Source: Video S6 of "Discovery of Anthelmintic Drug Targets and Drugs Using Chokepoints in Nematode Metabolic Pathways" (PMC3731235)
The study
The authors search nematode genomes for enzymes catalysing reactions that alone consume or produce a compound, pick existing drug-like compounds expected to act on them, and test these on the free-living worm Caenorhabditis elegans and on parasitic nematodes.

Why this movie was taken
It belongs to a set of control and treated movies. It shows Haemonchus contortus, a blood-feeding parasitic nematode, exposed to compound 1, perhexiline, a drug for angina chosen as an inhibitor of carnitine palmitoyltransferase (fatty acid oxidation). In the screen, 20 L1 larvae per microtitre well were kept in 50 µl nematode medium with fecal slurry and compound in DMSO (0.078 to 20 µM); motility was assessed once they had developed to L3, with a manual check at 72 h. The dose and exposure time in this movie are not stated. Single view, no fluorescent marker described, no labels; frame interval and scale are not given. Video S5 is the control.

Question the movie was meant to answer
How do the larvae look and move in the presence of the compound, compared with control larvae?

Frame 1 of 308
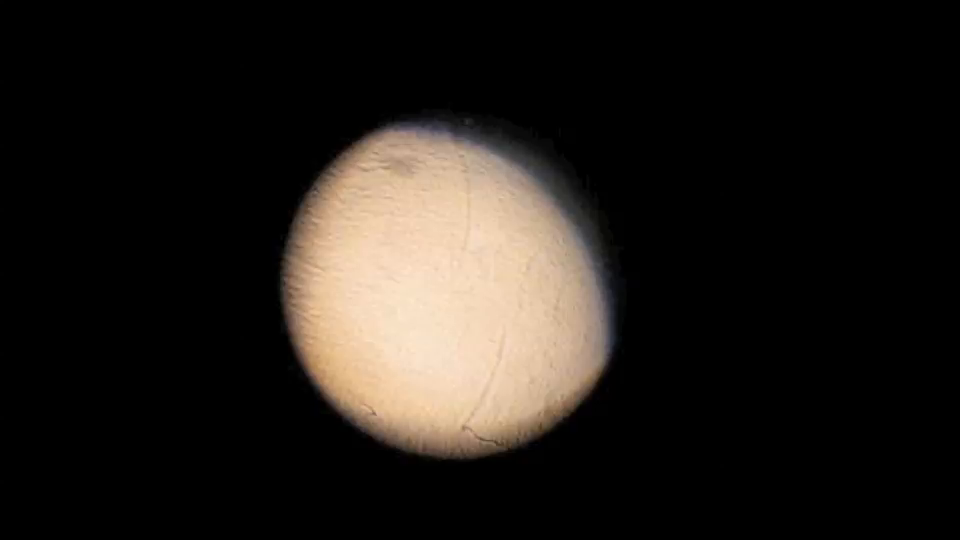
The system is a well of Haemonchus contortus larvae, the free-living stages of a blood-feeding parasite. In this species, L1 and L2 larvae feed on bacteria in faeces, while the infective L3 keeps the L2 cuticle as a sheath, stops feeding and lives largely on lipid stored in its intestinal cells. Carnitine palmitoyltransferase joins long-chain fatty acids to carnitine so that mitochondria can import and oxidise them. The resulting ATP helps power the body-wall muscles, whose dorsal and ventral bands contract alternately against a pressurised body cavity to bend the worm in waves. Perhexiline should block that import, so the movie probes whether larvae starved of this fuel still develop and move. Slowing alone would not prove the mechanism, since in some mammalian cells perhexiline acts independently of this enzyme (PMC10145508).

The larvae are most probably the two long, slender bodies that lie extended in gentle arcs, one near a margin and one reaching toward the opposite margin. Each is about as long and as thick as the larvae in the control movie. The darker wavy line and the short hook at the well's edge are not larvae: the control and another treated movie show the same two marks in the same places, so they lie in the optics. A single frame cannot tell whether the extended larvae are limp, resting or dead.

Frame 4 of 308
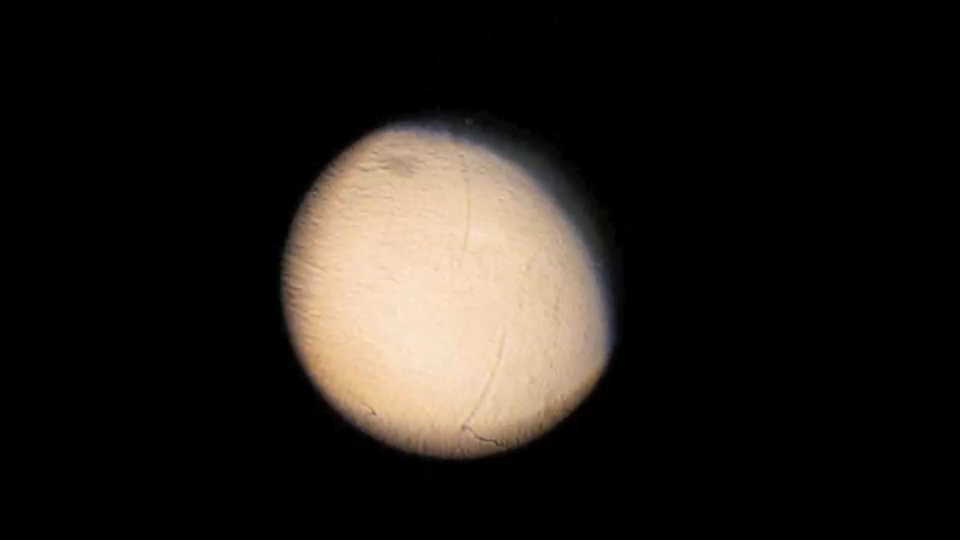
Neither extended larva bends over these four frames. Each keeps its single shallow arc, and no wave starts at either end.

This does not yet show paralysis, because a live larva may pause. It is nevertheless unlike the control, where larvae in the same kind of well are already in mid-bend as the movie opens. Infective L3 can become still and recover with light, so rest remains possible; a larva short of ATP, or a dead one, would look the same over so few frames, and the time they span is not given. The extended posture is the first biological hint: the body-wall muscles hold no tight bend on either side, as would fit slack muscle.

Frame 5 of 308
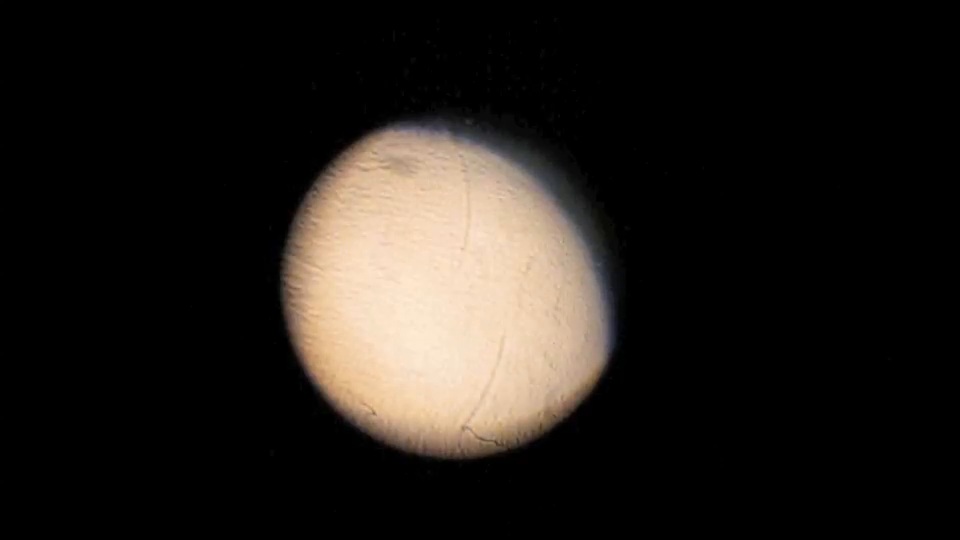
Neither extended larva bends or moves between these two frames. The fine texture sharpens slightly across the well, which reflects image compression and not movement of larvae or medium.

One more still frame adds almost nothing about the drug. Even the actively swimming control larvae can look unchanged from one frame to the next, so a single step cannot separate a stopped muscle from a working one. Whether blocked fatty acid import, a normal pause or death keeps these larvae extended cannot be told yet.

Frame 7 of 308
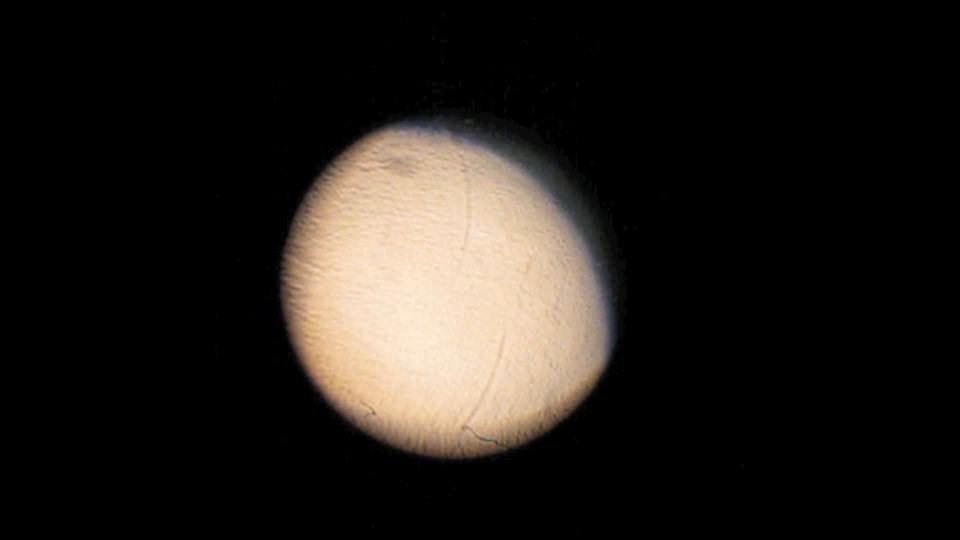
Neither extended larva makes a body bend across these three frames.

Size helps more than motion here. In other work, sheathed Haemonchus L3 average about 740 µm (PMC8477562), roughly double an L1. The two extended bodies match the control larvae in length, which fits larvae of one stage. If both movies share one magnification, which is likely but not stated, perhexiline did not leave these larvae markedly shorter than untreated ones. The stage itself still cannot be read, because neither the sheath nor the internal anatomy is resolved. The stillness does not yet separate rest from drug-induced paralysis or death.

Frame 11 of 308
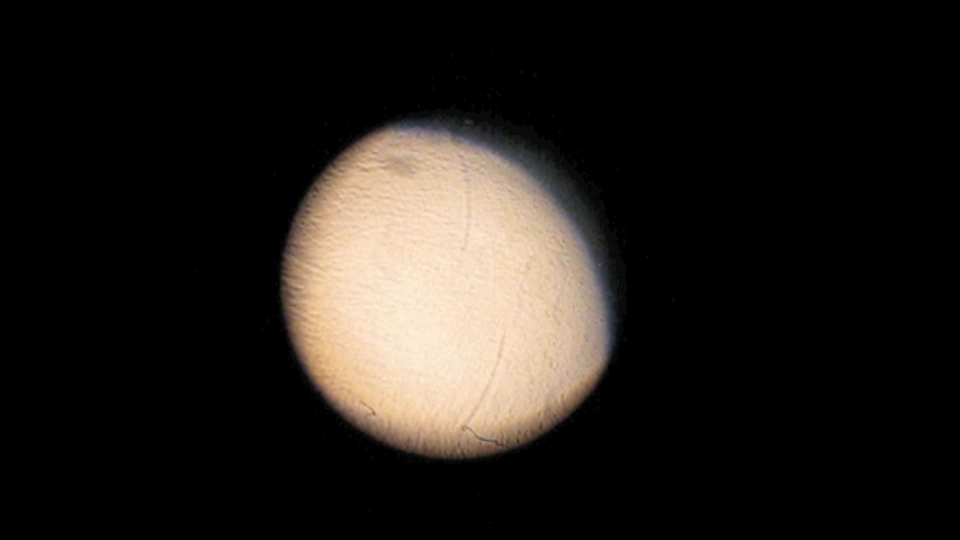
Neither extended larva bends or travels over these four frames, and no other larva swims through the visible part of the well.

Finding only two is not in itself a sign of loss. The screen placed about 20 larvae in each well, but if these bodies are about as long as a typical L3, the lit field is only some 2.4 mm across, probably a small part of the well floor. The control shows only three whole larvae and one or two more at its edge. The stillness fits reduced motility under perhexiline, perhaps because body-wall muscle lacks ATP from fatty acid oxidation, but ordinary rest or death would look the same over so short a stretch.

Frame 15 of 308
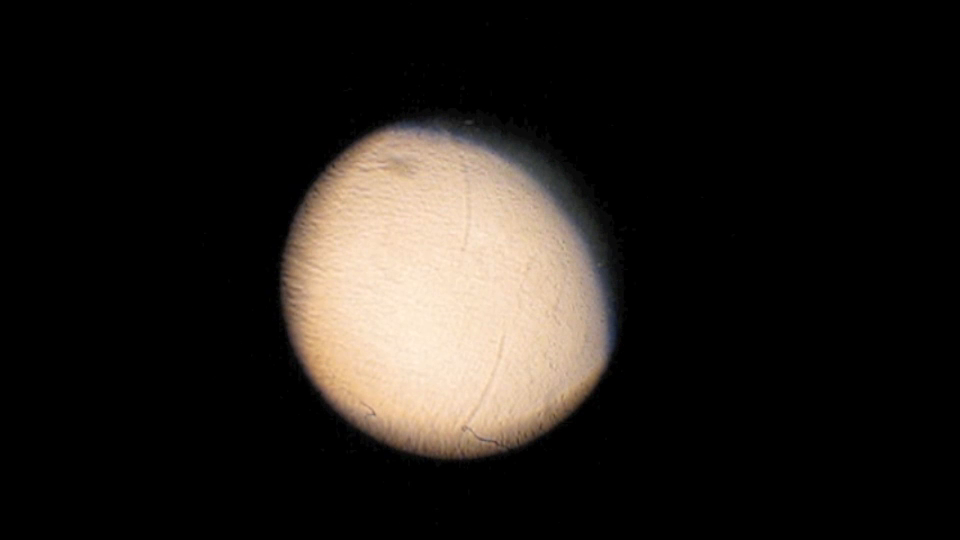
Neither extended larva twitches or bends in this interval. Each keeps its shallow arc along its whole length, with no flexing of either end. The wavy line at the well's edge does look smoother at its far end, but it lies in the optics and its texture changes with image compression, so this is not muscle activity.

The contrast with healthy larvae is beginning to show. Over these four frames the control larvae visibly change the shape of their bends. A living larva under perhexiline could still be resting, but nothing here indicates even weak contraction of the body-wall muscle.

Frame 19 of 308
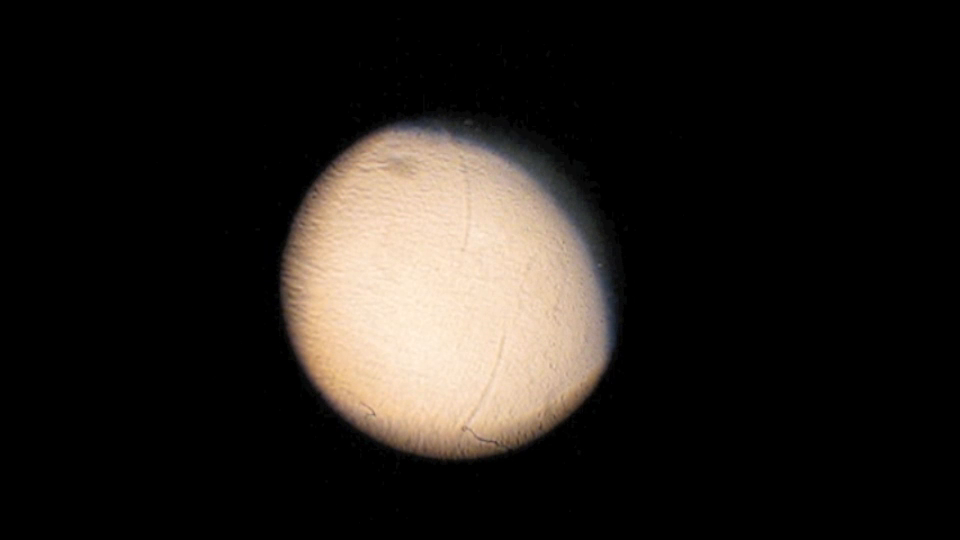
Neither extended larva makes a body bend in this interval. The larva reaching toward the edge keeps its shallow arc, and the other stays extended near the opposite margin.

There is no convincing muscle activity so far. In nematodes generally, a swimming wave needs dorsal and ventral muscle to contract in turn along the body, and in other work swimming Haemonchus L3 often coil up completely at low thrash rates (PMC2729753). Nothing here resembles part of such a cycle. The stillness remains compatible with perhexiline cutting the muscle's fuel supply, but equally with resting or dead larvae. Nineteen frames of unknown duration cannot separate these.

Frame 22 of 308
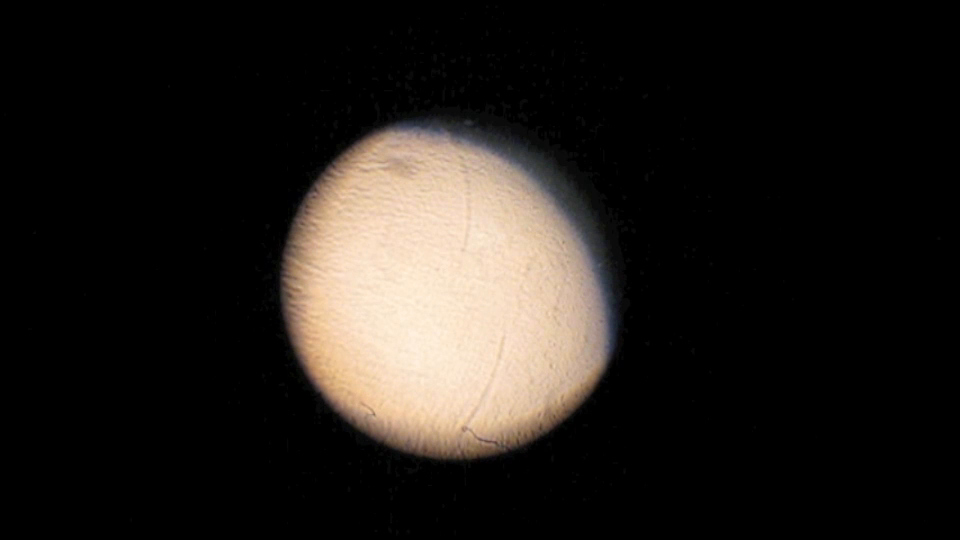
Neither extended larva makes a body bend in these three frames.

Posture adds something. In both larvae the straight distance between the ends is nearly the full body length, about 97 to 99 per cent, whereas control larvae usually fold to between about 40 and 90 per cent. An extended body is what a nematode tends to adopt when neither dorsal nor ventral muscle pulls harder, so slack muscle is plausible. In other work, some compounds give Haemonchus worms a straight form, while moxidectin makes adults coiled and then wavy (PMC7400099). Posture can therefore differ between kinds of drug injury, but it does not identify fatty acid import as the cause here, and a resting or dead larva may also lie straight.

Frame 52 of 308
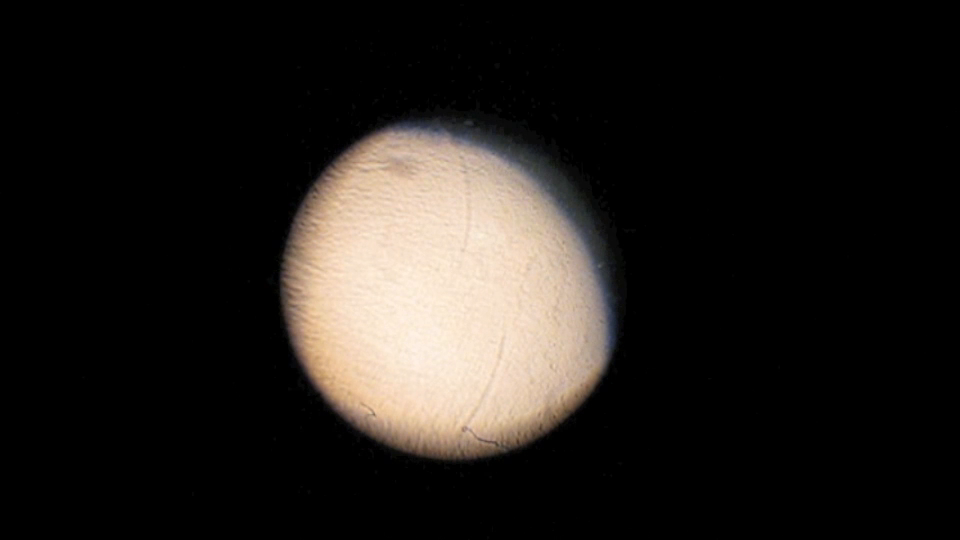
Both extended larvae stay still over this much longer stretch of thirty frames. They neither bend nor bend and return, since the arcs stay the same throughout.

This is where the difference from untreated larvae becomes clear. In the control, thirty frames are enough for every larva in full view to change posture strongly, and the clearest one repeats its bend about every 35 to 50 frames. Continuous swimming is therefore now unlikely in these two larvae, though a resting pause is not excluded.

If the drug is responsible, losing fatty acid import alone may not explain complete stillness quickly. Nematodes also hold glycogen and trehalose, which can supply ATP by other routes, so muscle would probably weaken as those reserves ran down. Full immobility would fit long exposure, broader toxicity of perhexiline, or death.

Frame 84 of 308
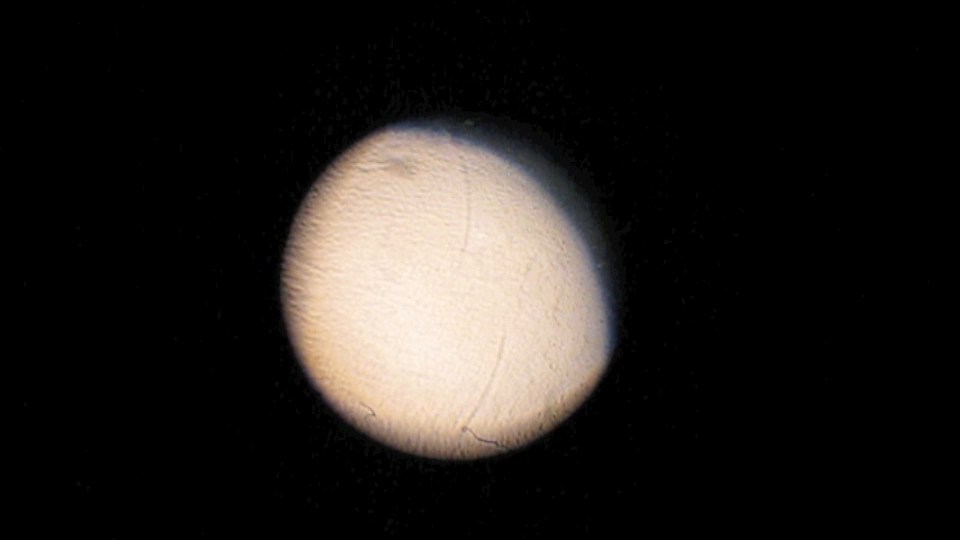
Neither extended larva bends or travels over these thirty-two frames, so the pause has now outlasted the longest gap before each control larva changes shape clearly.

The surroundings give a second, independent hint. A swimming nematode pushes on the liquid around it and tends to stir nearby particles, yet the fine specks across the well hold their places. This argues mildly against an active larva too faint to resolve here, although specks fixed to the plastic would not move in any case.

The longer stillness makes slow, continuous swimming less likely as well as vigorous thrashing. It fits loss of motility under perhexiline, but a resting or dead larva would look the same. A response to touch or strong light would be more telling.

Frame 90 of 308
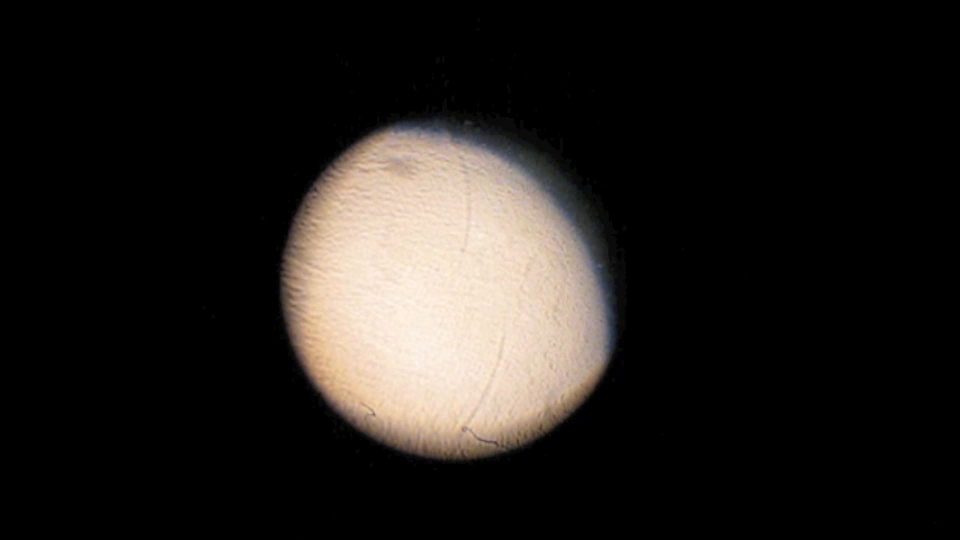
Neither extended larva bends, twitches or travels over these six frames, and no faint body starts to swim elsewhere in the well. The control larvae change shape clearly over the same number of frames.

So short a stretch adds little to the longer stillness already seen. It also shows how much rests on body bending alone: finer signs of life, such as pharyngeal pumping in a feeding L1 or L2, or the state of the intestinal lipid store in an L3, are not resolved here. Perhexiline could therefore have stopped the body-wall muscle while other tissues still work, or the larvae could be resting or dead, and this view would look the same.

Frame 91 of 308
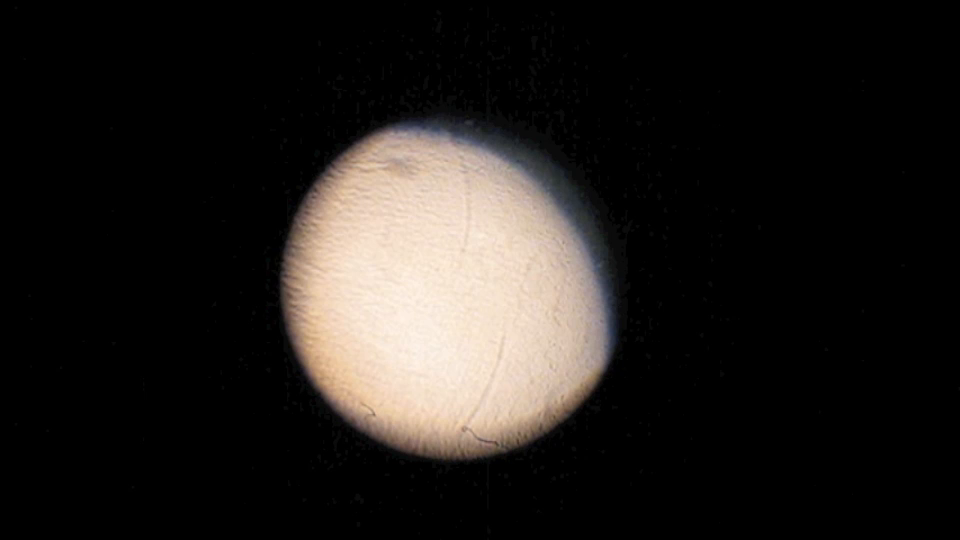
Neither extended larva bends or moves across this single frame step. The fine texture softens across the whole well at once, which is compression and not a tail or head flexing.

One frame is too short to test motility, so the case for perhexiline-induced stillness is no stronger than before, and rest and death both remain open.

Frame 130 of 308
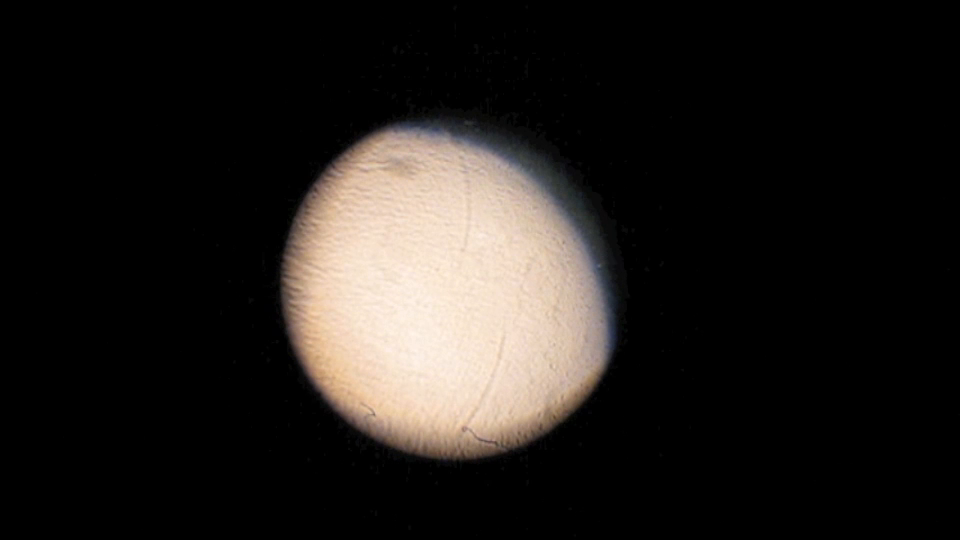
Neither extended larva bends or travels over these thirty-nine frames, close to the time one control larva takes for a full bend cycle.

What the stillness means depends on stage, which is not resolved. L1 and L2 feed and usually move about for much of the time, so prolonged stillness in them would point more strongly to drug injury. A sheathed L3 lives on its lipid store and can rest, so stillness alone says less. The larvae are about as long as the swimming control larvae, which argues mildly against early arrest and for failure of muscle in larvae that had already grown, if the magnification is the same. Whether that failure comes from lost fatty-acid-derived ATP, another toxic effect or death is not shown.

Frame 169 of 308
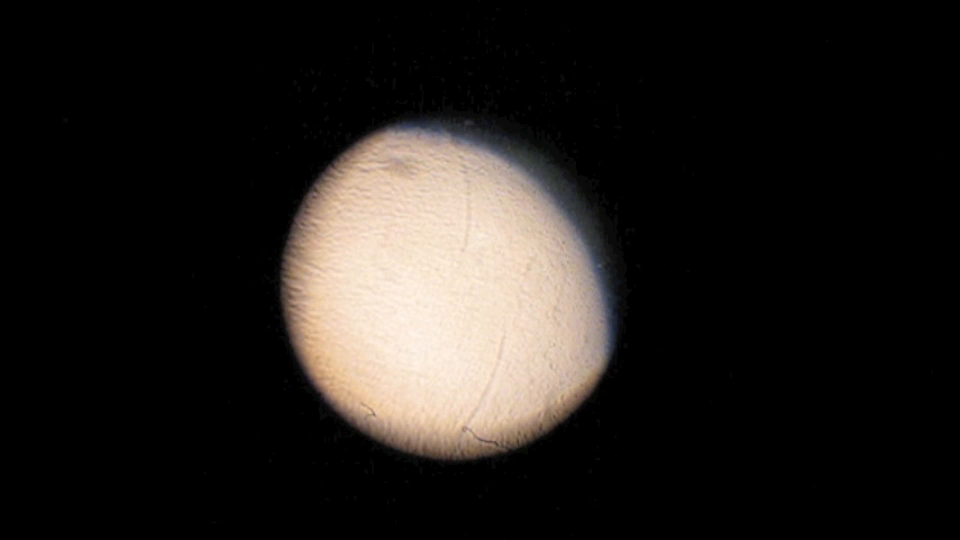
Neither extended larva bends or travels over these thirty-nine frames, and no larva swims among the specks elsewhere in the well. By the same frame count in the control, its larvae have coiled, uncoiled and swung their bodies repeatedly, so a shared slow moment is an unlikely explanation for two larvae being still together here.

Two neighbours holding still independently makes plain rest somewhat less likely, but not unlikely enough to discard, since larvae kept in the same dark or cool conditions could settle together. Perhexiline acting on all larvae in the well, by starving the muscle of ATP or by killing them, would give the same picture.

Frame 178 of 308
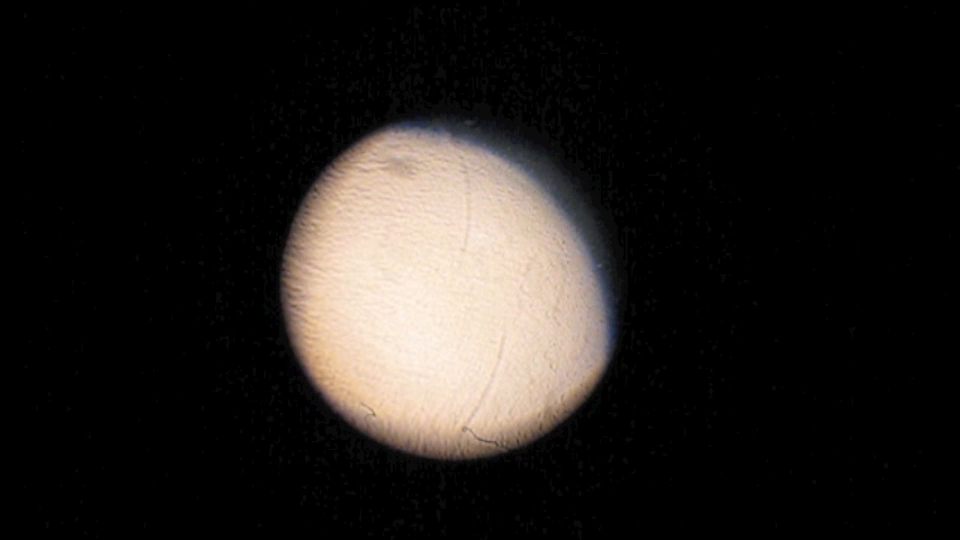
Neither extended larva bends or travels over these nine frames, and no faint larva swims toward the well's margin, where only the lighting and compression flicker.

Nine frames are less than one control bend cycle, so this adds almost nothing to the longer stillness already seen. The body-wall muscles still show no alternation of dorsal and ventral contraction. That is what loss of motility under perhexiline would look like, but it does not show that blocked fatty acid import is the cause. Rest and death remain open.

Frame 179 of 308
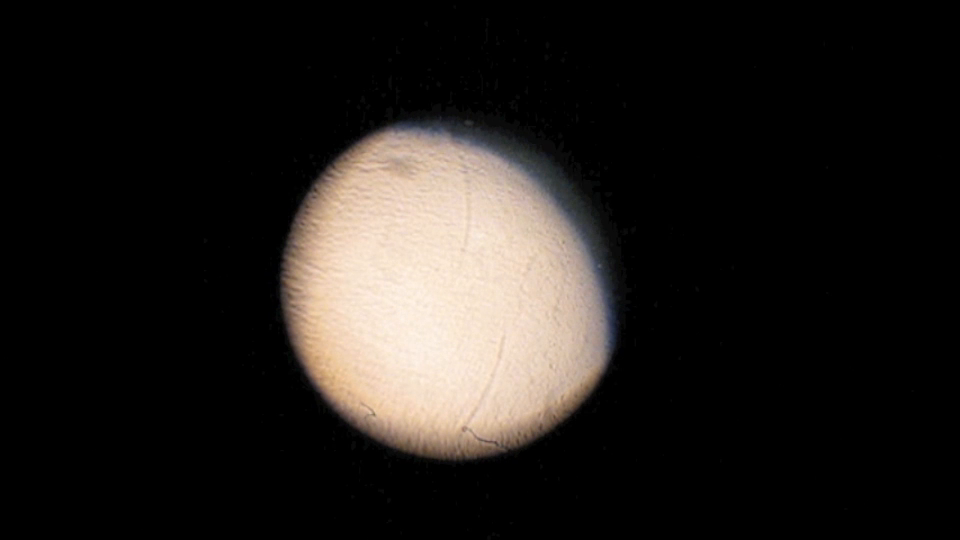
Neither extended larva bends or travels across this single frame step. The texture shifts across the whole well at once, so this is an image refresh and not muscle shortening.

A single step is too short to test whether body-wall muscle can still drive a wave; even the control larvae show no clear change over this step. The evidence on perhexiline is the same as before: prolonged stillness in an extended posture, with rest, drug-induced paralysis and death all still possible.

